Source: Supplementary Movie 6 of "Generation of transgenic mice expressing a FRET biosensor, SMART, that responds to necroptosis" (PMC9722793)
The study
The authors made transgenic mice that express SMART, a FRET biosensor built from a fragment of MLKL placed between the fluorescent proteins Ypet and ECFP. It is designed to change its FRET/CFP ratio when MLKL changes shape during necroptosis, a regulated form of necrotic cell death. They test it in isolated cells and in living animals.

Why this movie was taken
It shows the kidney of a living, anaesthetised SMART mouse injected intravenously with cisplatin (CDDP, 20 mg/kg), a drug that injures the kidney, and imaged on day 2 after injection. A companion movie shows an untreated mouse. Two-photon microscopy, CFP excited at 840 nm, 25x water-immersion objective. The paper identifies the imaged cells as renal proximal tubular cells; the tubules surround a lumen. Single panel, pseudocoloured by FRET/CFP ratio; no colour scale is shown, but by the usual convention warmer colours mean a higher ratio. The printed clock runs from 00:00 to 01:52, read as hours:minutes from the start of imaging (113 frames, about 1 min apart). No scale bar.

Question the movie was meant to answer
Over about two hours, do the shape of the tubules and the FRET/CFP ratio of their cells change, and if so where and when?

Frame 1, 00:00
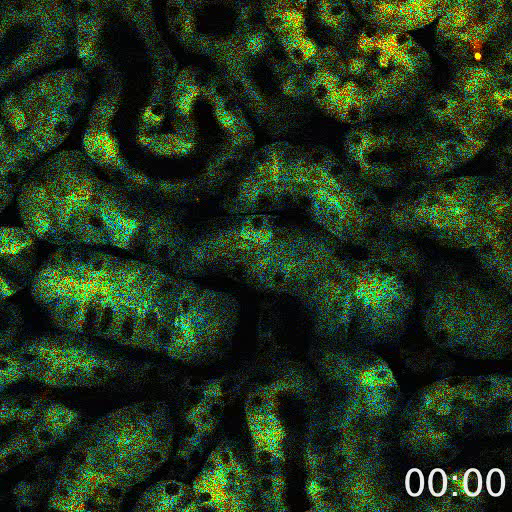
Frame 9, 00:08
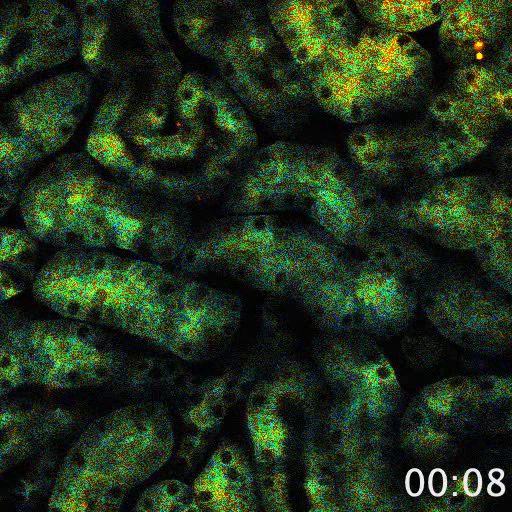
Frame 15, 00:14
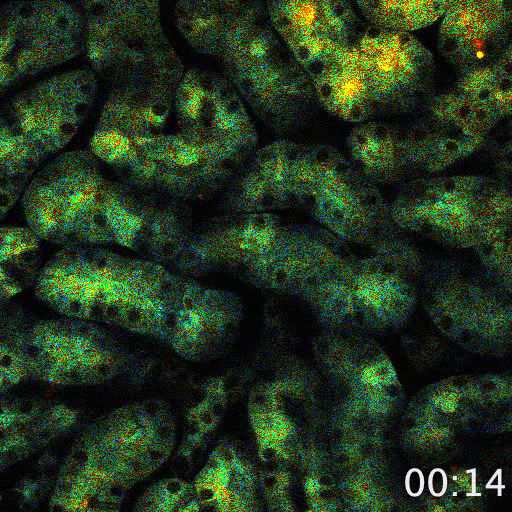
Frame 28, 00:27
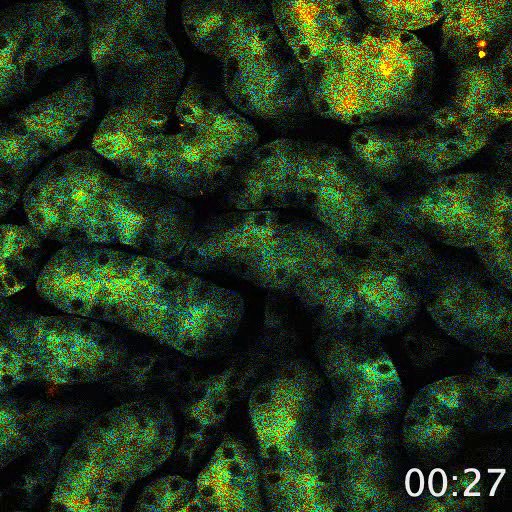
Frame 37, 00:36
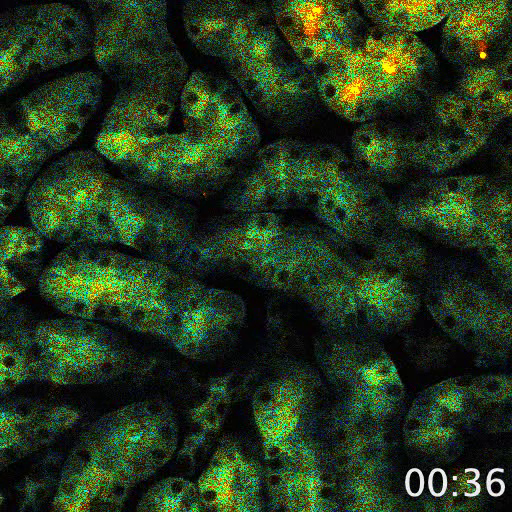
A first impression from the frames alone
Open tubule lumens close within 25 minutes while outer borders barely move. Seen: several separate lumens fill from their walls, starting within minutes of the start of imaging, and never reopen. Closure appears at both depths the kidney alternates between. Inference: constant outer width with a lost lumen points to cell swelling, apical blebbing or shed material more than to simple collapse from lost flow. Closure so soon after imaging starts, on day 2 of injury, suggests an acute second event such as a fall in perfusion or filtration in a sensitised kidney.

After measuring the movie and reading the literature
Kidney tubule channels close soon after imaging starts
In one cisplatin-treated mouse, six of six tracked open kidney-tubule channels closed at nearly the same time within about 25 minutes of the start of filming and stayed shut; the source paper already reports this closure, and neither its mechanism nor its trigger can be settled from the movie.

What the movie cannot show comes first: there is one treated mouse, and no flow, pressure, depth-stack or cell-volume data. Why the channels closed is therefore untested.

What is seen is clear. Most tubules already lacked a visible channel when filming began. Six lumen profiles, in about five tubules, were open, and six of six closed. Their dark area fell to half between frames 9 and 14; four of six gave a clean 15% endpoint, between frames 14 and 25, and the other two are closed by eye. The spaces filled to wall-like brightness. Later single-frame rises in dark area, in three boxes, were not all motion frames, but the frames viewed show gaps between tubules moving into the box and no reopened lumen. Most neighbouring signal was steady, though one tubule dimmed for some minutes, and nuclei in closed tubules stayed recognisable. Focus drift alone is a poor explanation. In the untreated kidney none of five tracked lumens closed.

The observation is in the source paper. Its text reports the occlusion, Fig. 6b draws this very lumen closing and Fig. 6c marks the time. Supplementary figures do not add kidney data.

The first reader inferred swelling from a constant outer width. That step does not hold, because a narrow lumen takes up little of a round tube's cross-section and its loss needs only slight narrowing. But the opposite, collapse without swelling, is not proven either. All 15 profiles were re-measured: five were usable at the main threshold, all in the curved tubule. All five narrowed, by 8-13%. Three matched or fell below the width expected if wall volume is conserved, and two, in the neck, exceeded it. Results change with threshold, and closed tubules, which should not narrow, varied from -17 to +16% around a median of -1%. The widths do not decide between collapse and swelling.

A shared trigger is a fair inference from the synchrony. Lost filtration or flow, the suction mount, and the disease itself all remain possible. Cisplatin is reported to lower peritubular perfusion and tubular area, and reperfusion after ischaemia narrows or blocks rat tubules within ten minutes; neither tests this case.

One remark for readers: the paper's histology marks dilated lumens on day 2 while its live image shows closed ones. If imaging itself helped close them, the order of occlusion and necroptosis signal would need care. That is a suggestion. As a finding, the closure is real, already published and scored low.

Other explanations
Mechanism: (1) cell swelling or apical blebbing, 35%: for, two of five usable profiles are wider than collapse predicts and fill is as bright as wall; against, the other three. (2) Shed material plugging the lumen, 10%: for, reported after ischaemia-reperfusion; against, no clear cast or moving debris seen, though debris without the sensor would be invisible. (3) Depth shift as the whole account, 5%: against, nuclei persist in neighbours and closure is seen at both depths; some depth contribution is not excluded. Other or mixed, 5%. Trigger, a separate question: (a) loss of flow or filtration, 40%, which may itself come from the preparation; (b) direct compression or suction by the holder, 15%: for, early timing and aspiration fixation; against, the untreated kidney stayed open, but that is one animal. (c) ongoing cisplatin injury unrelated to imaging, 30%: for, most tubules already closed at frame 1; against, six lumens closing together. Unknown, 15%.

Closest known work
PMC9722793 (opened) is the nearest: the same movie and same closure, already reported and drawn. Left as new are only the areas and timing of six lumens and the width check. PMC8050301 (passages opened): rat, two-photon; within 10 min of reperfusion lumens narrowed and masses blocked 30-40% of tubules; similar speed, but clamp injury and visible masses. PMC12128961 (passages opened): cisplatin mice, falling peritubular perfusion and smaller tubular area; no lumen closure passage found. PMC8988037 and PMC8838648 (passages opened): methods review and multiphoton after cardiac arrest; no lumen closure found.

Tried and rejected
My first width argument used five hand-picked profiles and claimed a close fit to collapse. Re-run on all 15 profiles with a closed-tubule control it weakened, and it is now reported as inconclusive. The statement that late spikes coincide with motion was tested and withdrawn. Global brightness change and focus loss do not explain the closure as a whole. The deep tubule's outer width cannot be measured because it touches its neighbour. Searches for collapse after loss of flow found no direct match; they cover titles and abstracts, so older work may be missed.

